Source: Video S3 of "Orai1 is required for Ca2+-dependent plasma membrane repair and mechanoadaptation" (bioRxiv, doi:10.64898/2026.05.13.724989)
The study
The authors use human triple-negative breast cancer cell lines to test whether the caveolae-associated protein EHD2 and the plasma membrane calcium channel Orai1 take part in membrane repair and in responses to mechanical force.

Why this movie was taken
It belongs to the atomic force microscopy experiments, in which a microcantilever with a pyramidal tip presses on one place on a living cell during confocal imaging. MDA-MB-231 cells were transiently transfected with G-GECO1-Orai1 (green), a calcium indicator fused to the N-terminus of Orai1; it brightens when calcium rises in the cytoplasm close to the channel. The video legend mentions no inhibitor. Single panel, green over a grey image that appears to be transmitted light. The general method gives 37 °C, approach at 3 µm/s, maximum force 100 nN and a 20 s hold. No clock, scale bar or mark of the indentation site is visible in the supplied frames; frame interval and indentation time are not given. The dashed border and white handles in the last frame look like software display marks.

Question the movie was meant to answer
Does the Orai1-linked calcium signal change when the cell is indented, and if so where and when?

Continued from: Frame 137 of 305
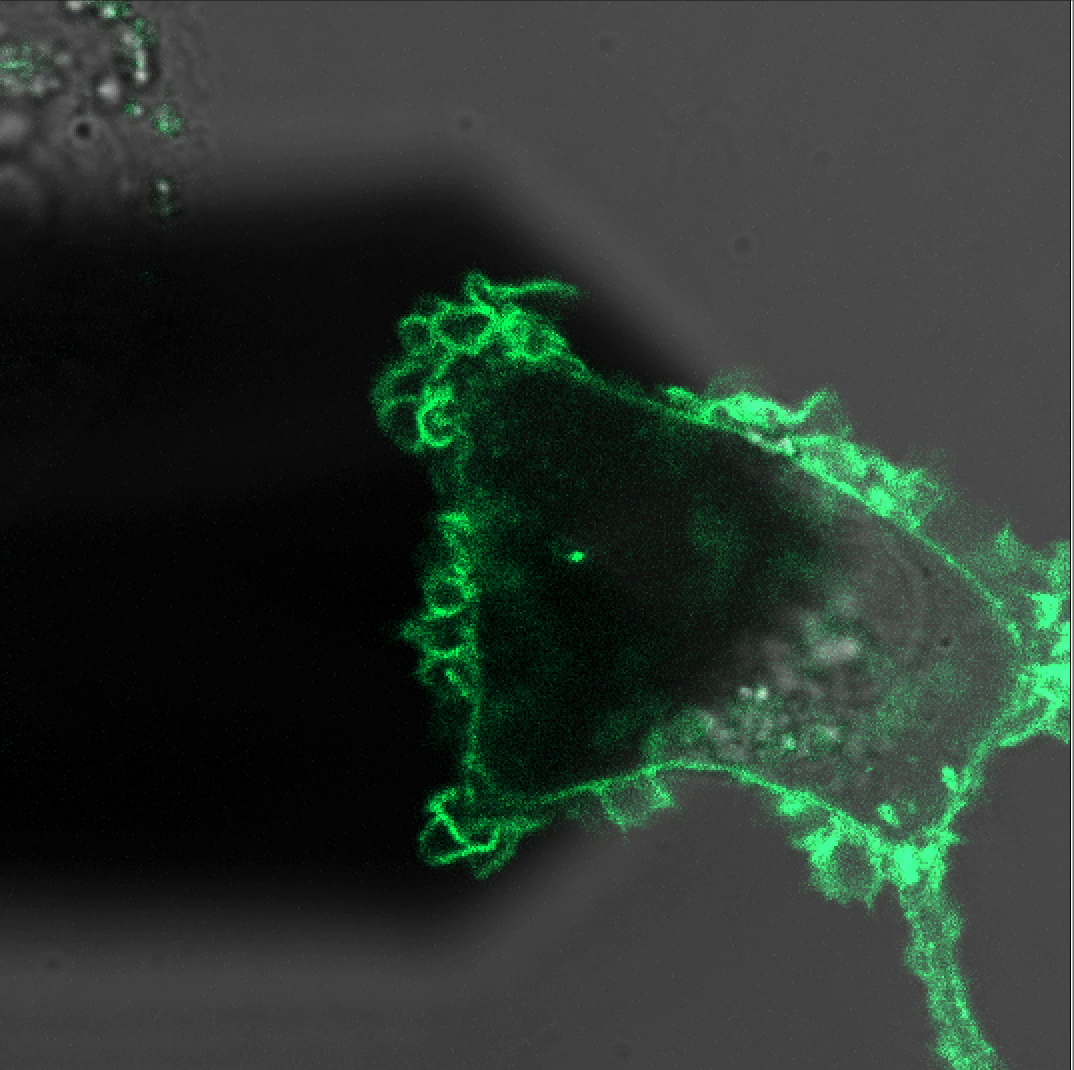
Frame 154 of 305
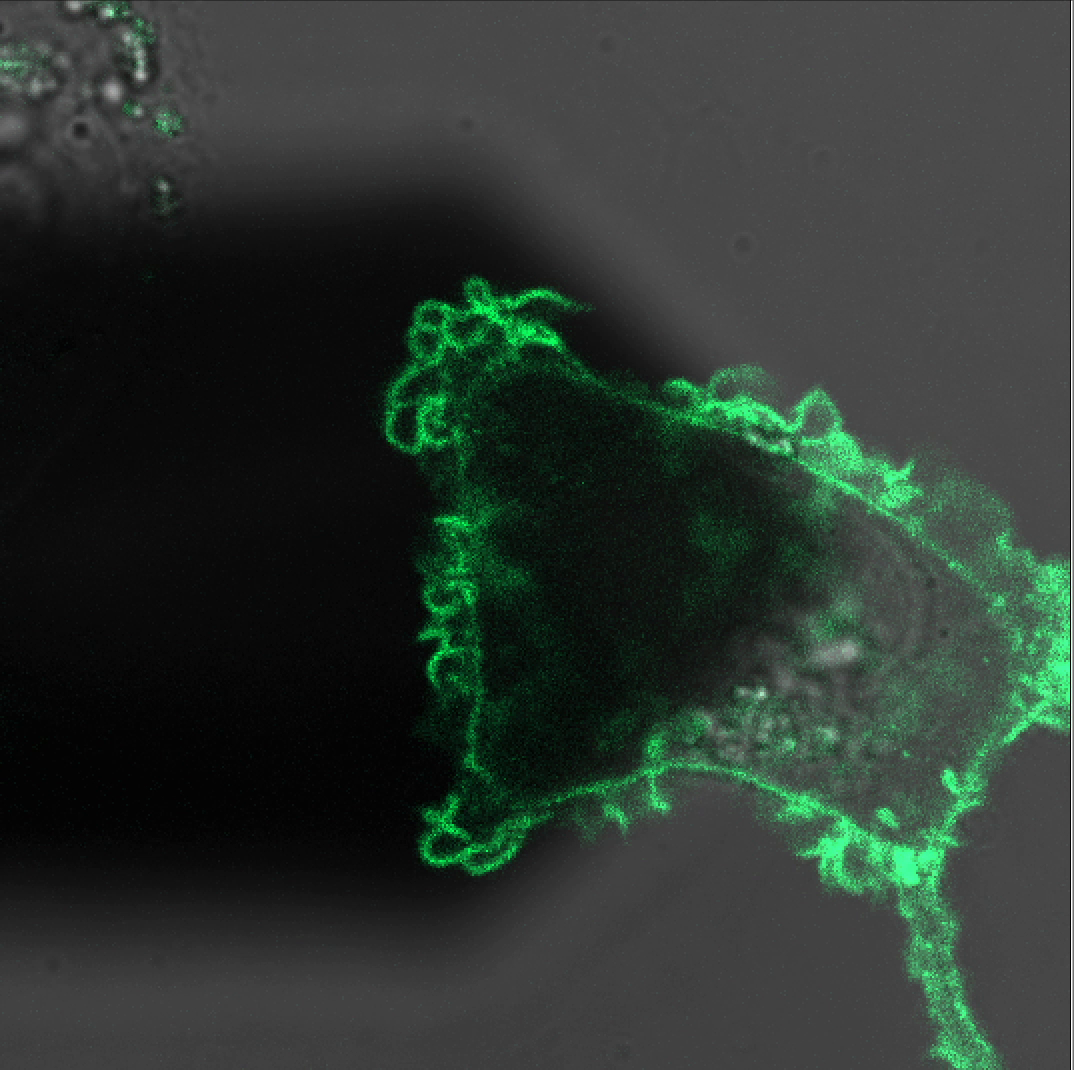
The cell keeps calcium near Orai1 high even though the tip has probably just lifted off, so the response appears to outlast the press. The compact spot is unchanged through frame 151 and gone by 154 without spreading or fading, while the lever's edge softens slightly. That fits loss of a tip reflection, although a small entry site closing abruptly could look similar. G-GECO1-Orai1 stays bright along the trailing process, its base and the nearby margin, so pumps have not yet restored resting calcium, perhaps because store-operated entry or a slow leak continues.

The first slight decline begins before the spot disappears: by 146 the lamella's far margin has lost several percent while the trailing process holds its peak, and by 154 the far margin is down by about a seventh and the process by only a few percent. The region that rose first may therefore be the first to recover, with extrusion starting to win while the tip still presses; less reflected light or a focus change could account for part of so small a loss.

The edges keep remodelling: the rounded lobe on the concave margin collapses into thin folds, the opposite margin opens into a broad thin sheet, and the far-corner ruffles resolve into open loops. No rupture, bleb or scar appears at the former contact, but a small tear could go unseen.

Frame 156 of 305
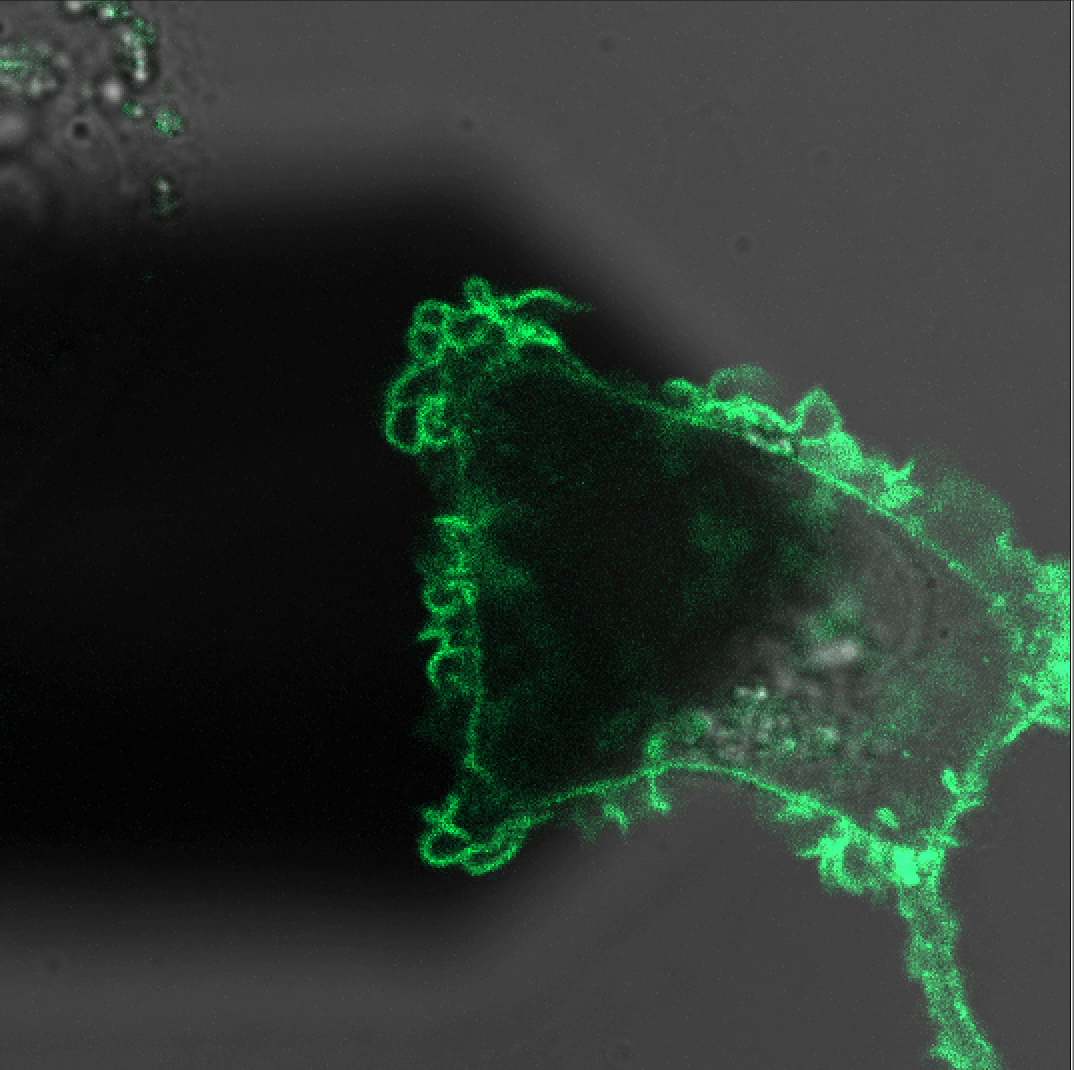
The cell shows no change here: G-GECO1-Orai1 keeps the same brightness along the trailing process, its base and the ruffled margins, and every membrane fold and perinuclear body matches frame 154. Ruffles that were moving from one acquired image to the next would hardly freeze completely, so this is probably the same acquired image repeated, as seen earlier in the movie, rather than a true calcium plateau.

The claim that calcium near Orai1 stays high after the tip lifts therefore still rests on one independent image, and the compact spot's absence gains no fresh support. If pumps are winning, the next new image should dim across the whole margin, including the trailing process outside the lever's shadow; continued store-operated entry or a slow leak should keep it bright.

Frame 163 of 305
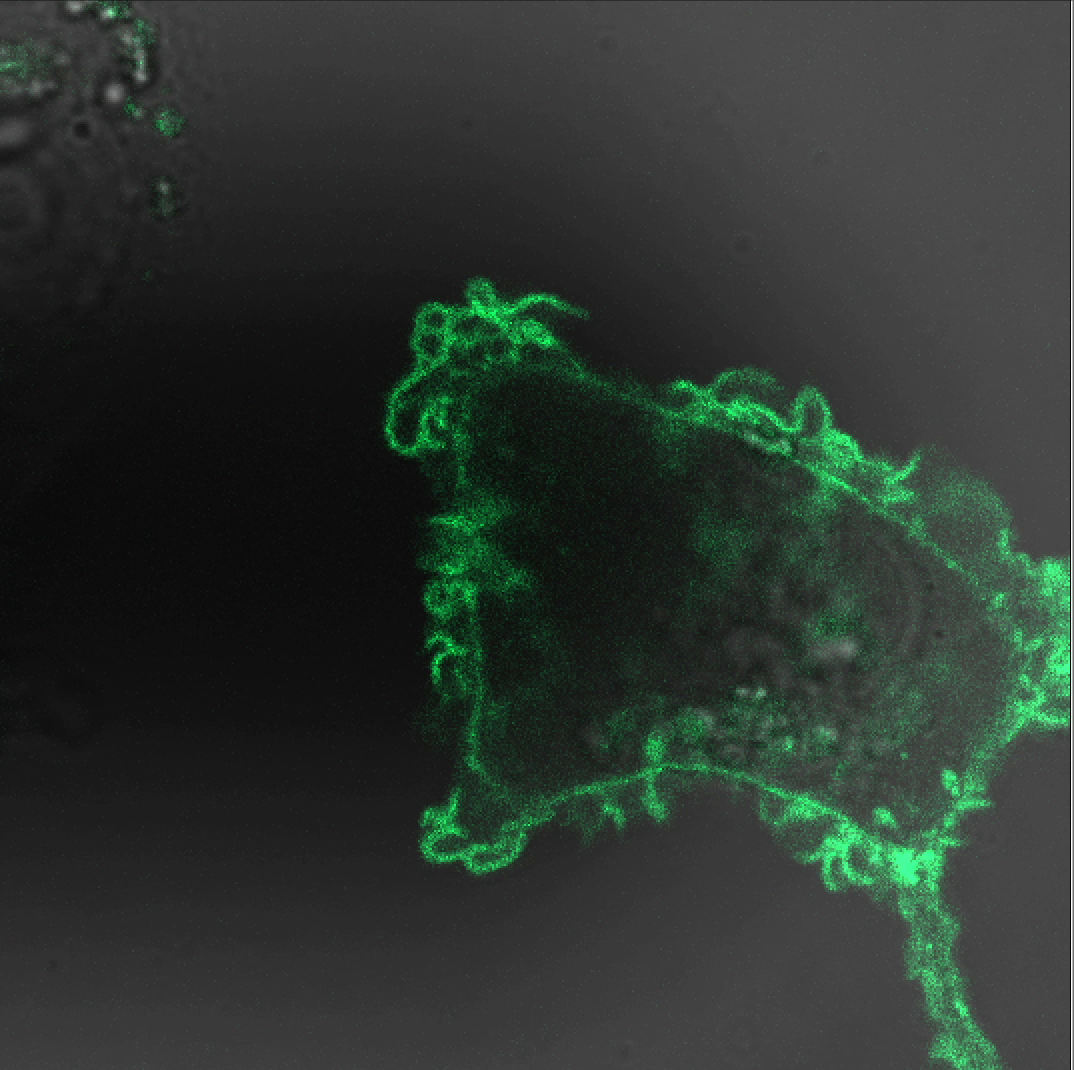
The cell is now free of the tip and may be starting to clear calcium beneath its membrane, but it remains well above its resting state. The lever's sharp outline gives way to a broad, diffuse shadow at 163, as expected if it has risen well clear, which supports the earlier reading of lift-off. G-GECO1-Orai1 dims modestly along the trailing process, at its base and on the neighbouring margin, where the lever's shadow never reached. PMCA and SERCA pumps could be starting to outpace entry; a small focus shift or moving membrane folds could also contribute. The reporter is still far brighter than before contact, so residual store-operated entry or a slow leak remains possible.

The cell keeps its outline and most of its ruffles, with only small changes in their loops and folds. No dimple, bleb or retraction is visible around the former contact, which argues against gross rupture but not against a small tear that has resealed.

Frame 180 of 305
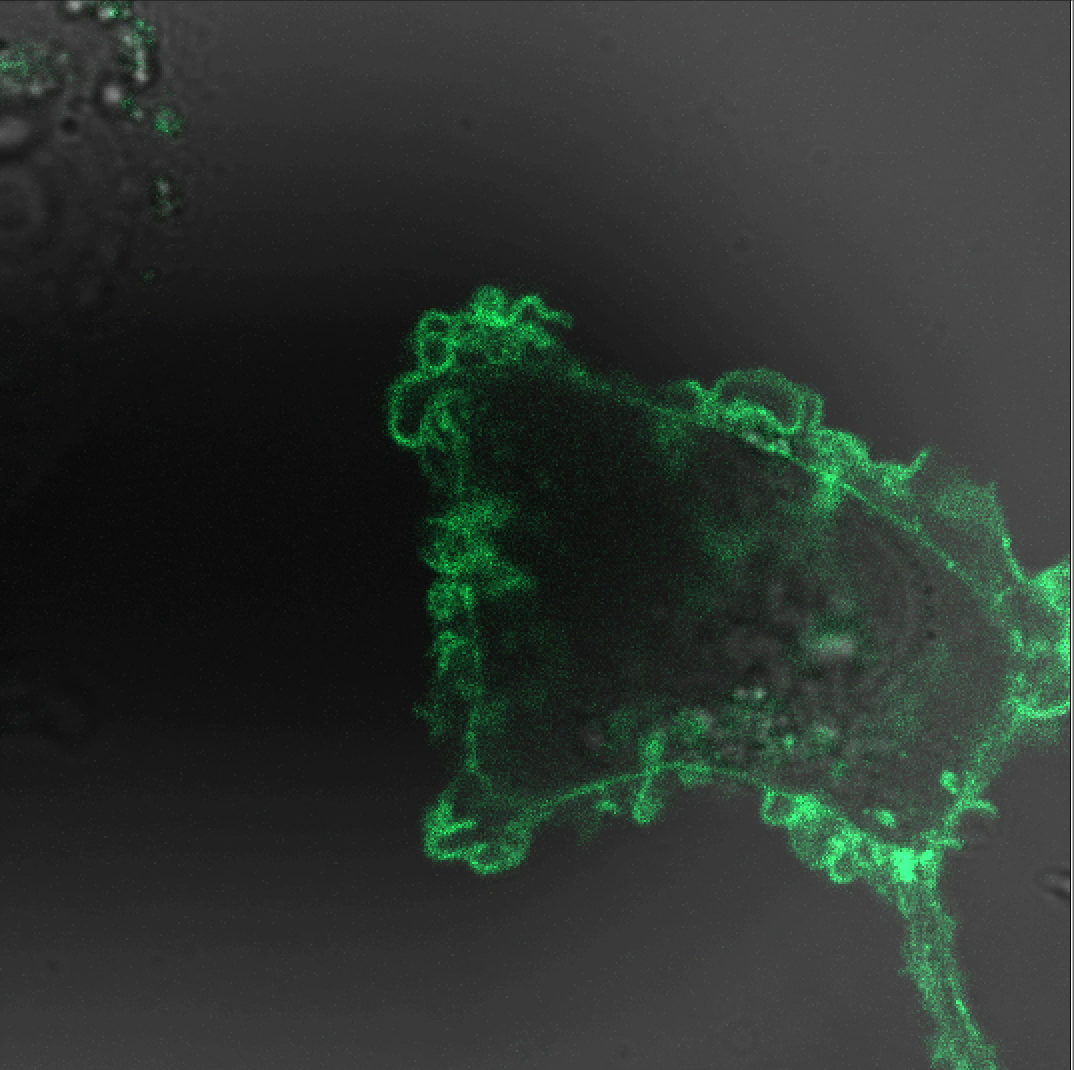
The cell seems to be clearing calcium from beneath its membrane slowly rather than snapping back to rest. G-GECO1-Orai1 dims a little further by 174 and 180 along the trailing process and its neighbouring margin, while the perinuclear bodies and the neighbouring cell change little. This continues the decline suggested at 163, probably as PMCA and SERCA pumps gain on the influx. The margins still outshine the pre-contact state, so residual store-operated entry is plausible, and bleaching, focus or moving folds could account for part of the small loss.

The cell's edges stay mobile. Two ruffle loops on the margin opposite the trailing process open into one broad arch, the thin sheet beside them gains a sharper edge, and scattered folds next to it gather into a smoother lobe. The far-corner projection shortens and curls. Actin turnover probably drives this, possibly still influenced by calcium. Because the cell keeps its outline and ruffling, it appears to have survived the press without gross damage.

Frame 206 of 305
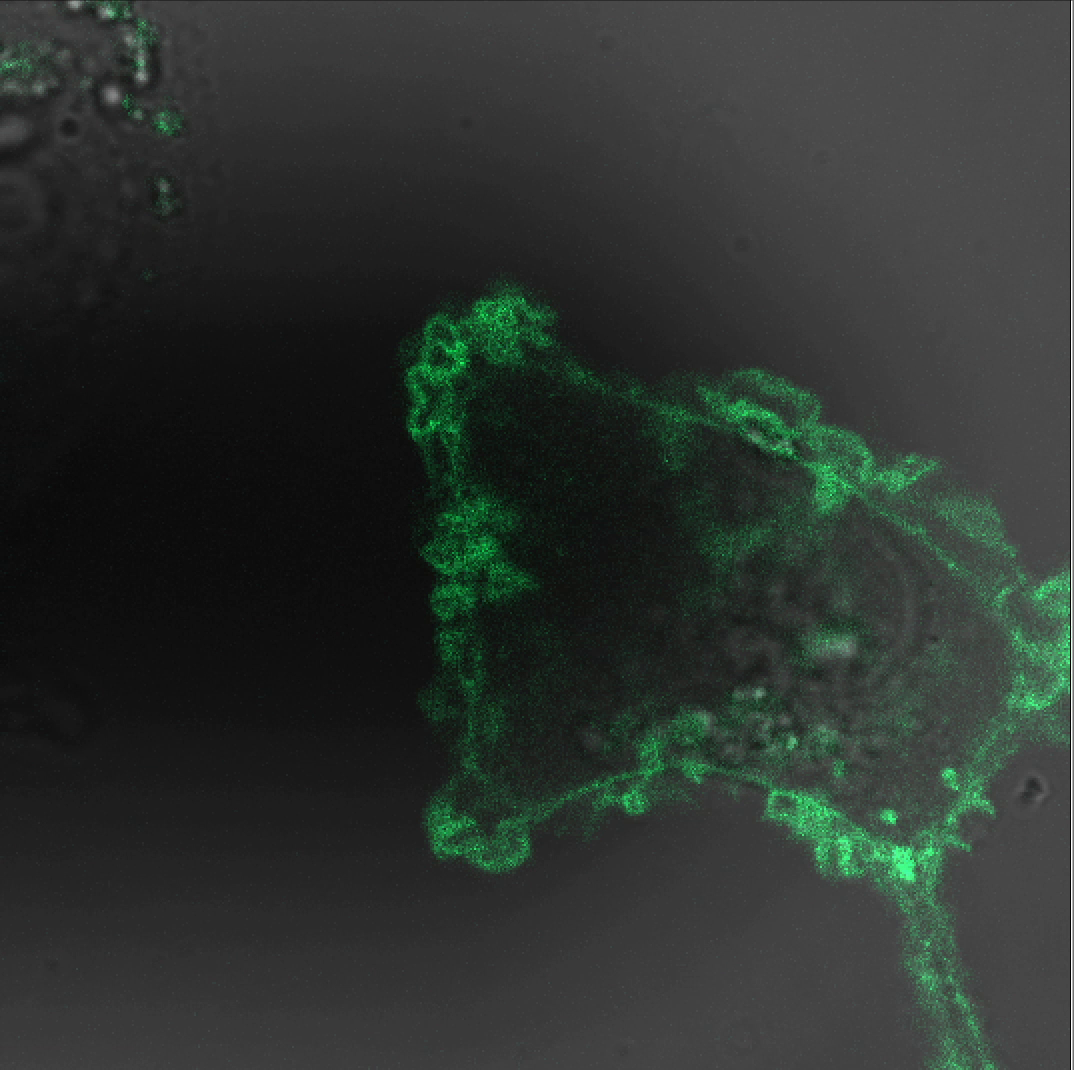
The cell probably continues to clear calcium from beneath its membrane, slowly and everywhere at once. G-GECO1-Orai1 loses a little more signal in small steps along the trailing process, its neighbouring margin and the far-corner ruffles, with no single region recovering first. That fits pumps along the whole membrane and ER gaining on a weakening influx. The margins remain brighter than before contact, so some store-operated entry may persist. The ruffles also look softer by 206, so a focus drift or bleaching could explain part of this small loss.

The cell is also drawing in some ruffles. The large loop at the far corner narrows toward the margin, the thin projection there merges into a compact patch, and the stalked lobe on the concave margin shortens. The broad arch opposite flattens slightly. Ruffles normally fold back as actin disassembles, so this is probably ordinary turnover. The cell body keeps its outline, with no sign of delayed blebbing or collapse.

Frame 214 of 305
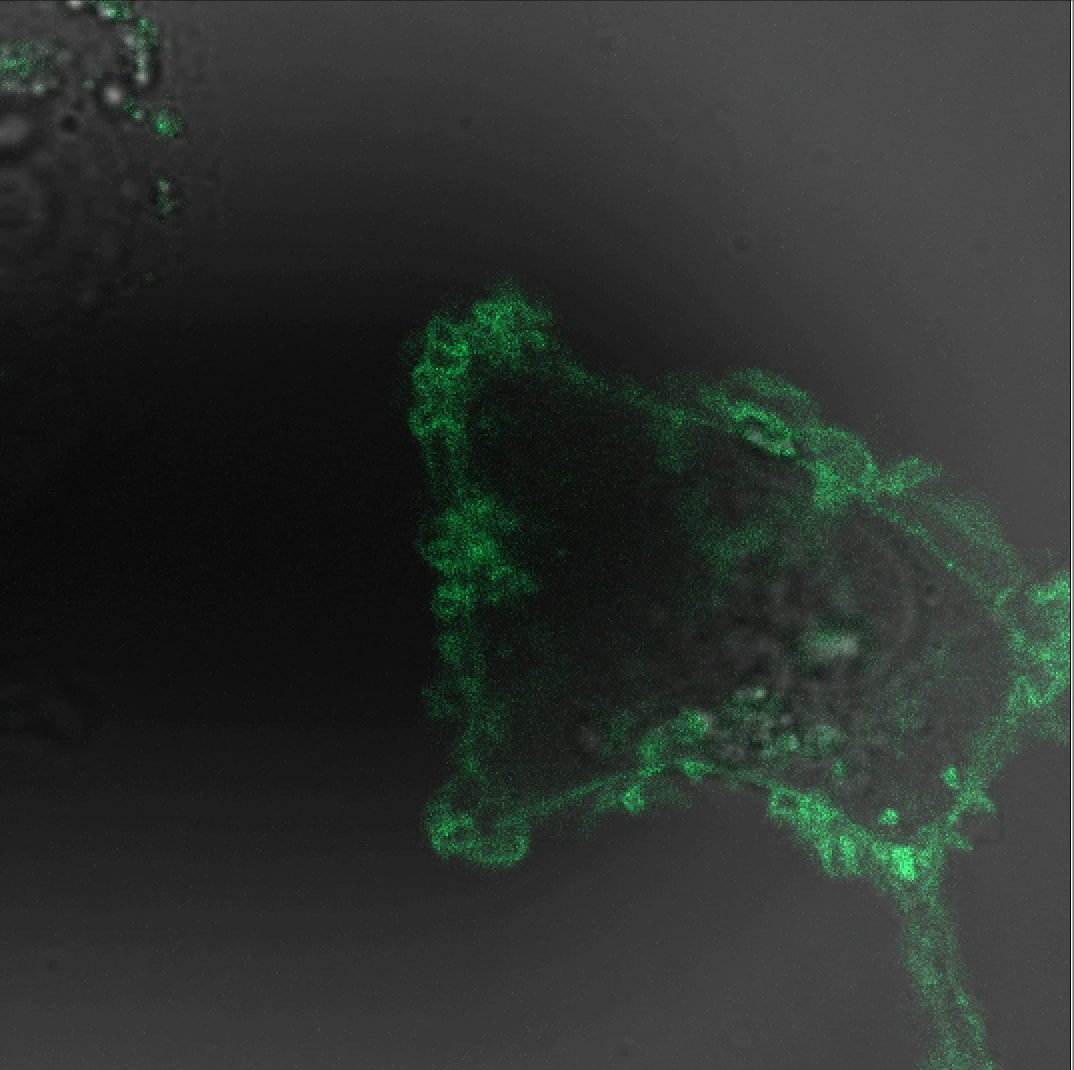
The cell goes on clearing calcium from beneath its membrane, and the fall is now easier to see. G-GECO1-Orai1 stays unchanged through 211, probably one acquired image repeated, and is dimmer at 214 along the trailing process, the broad sheet opposite and the ruffled margins on every side. The neighbouring cell and most perinuclear bodies hold their signal, which argues against a general loss of gain or light. Pumps are probably outpacing whatever influx remains, with store-operated entry perhaps winding down as the ER refills. The margins still outshine the pre-contact state, so recovery is incomplete, and slightly softer ruffles leave room for a focus contribution.

The ruffles keep turning over: the paired lobes at the far corner nearest the concave margin become a hollow, rim-bright fold, while loops at the opposite corner lose their sharp outlines. The cell's overall outline holds, so falling calcium comes with neither retraction nor blebbing.

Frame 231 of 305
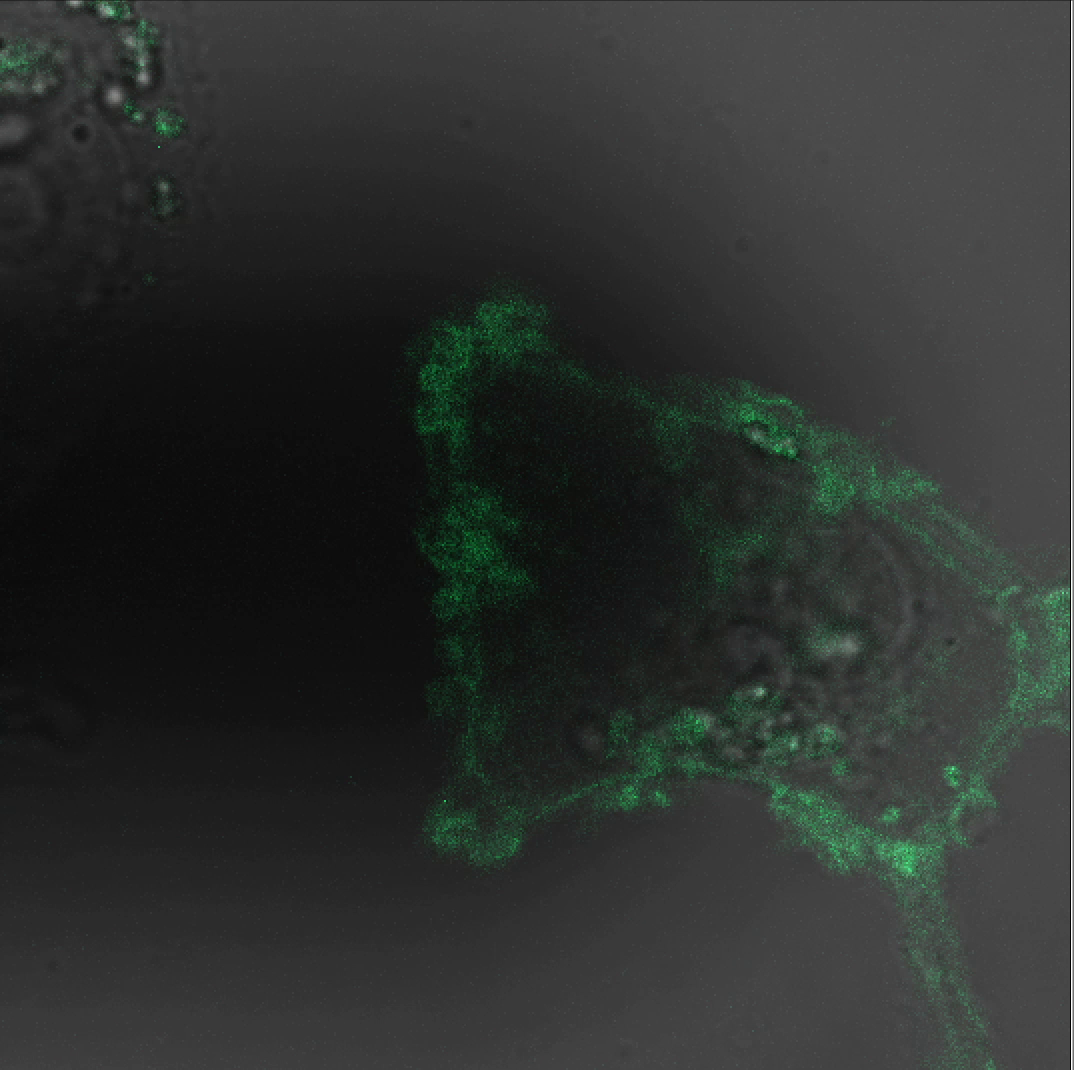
The cell keeps lowering calcium beneath its membrane, and every margin shares in the fall. G-GECO1-Orai1 dims in two steps, by 223 and again by 231, losing about a third along the far lamella and the broad arch opposite the concave margin and somewhat more along the trailing process. The perinuclear bodies and the neighbour's similar bodies hold their signal, and the neighbour's granules keep their sharpness, so bleaching, falling laser power or a general focus shift is unlikely to explain it all. Extrusion and ER uptake therefore probably now exceed influx, as expected if Orai1 is closing or a small leak has sealed. This loss is steeper than the shallow decline just after lift-off; a calcium sensor near saturation hides the first part of a fall and reveals the later part, so calcium itself may have been dropping more evenly. The margins still outline the cell more strongly than before contact.

The edges are also flattening: the broad arch narrows toward the margin, the ruffle outside the peripheral body shrinks, and folds near the trailing process merge into a smoother band. Actin disassembly in old ruffles probably explains this; falling calcium may contribute, but the cell body does not retract.

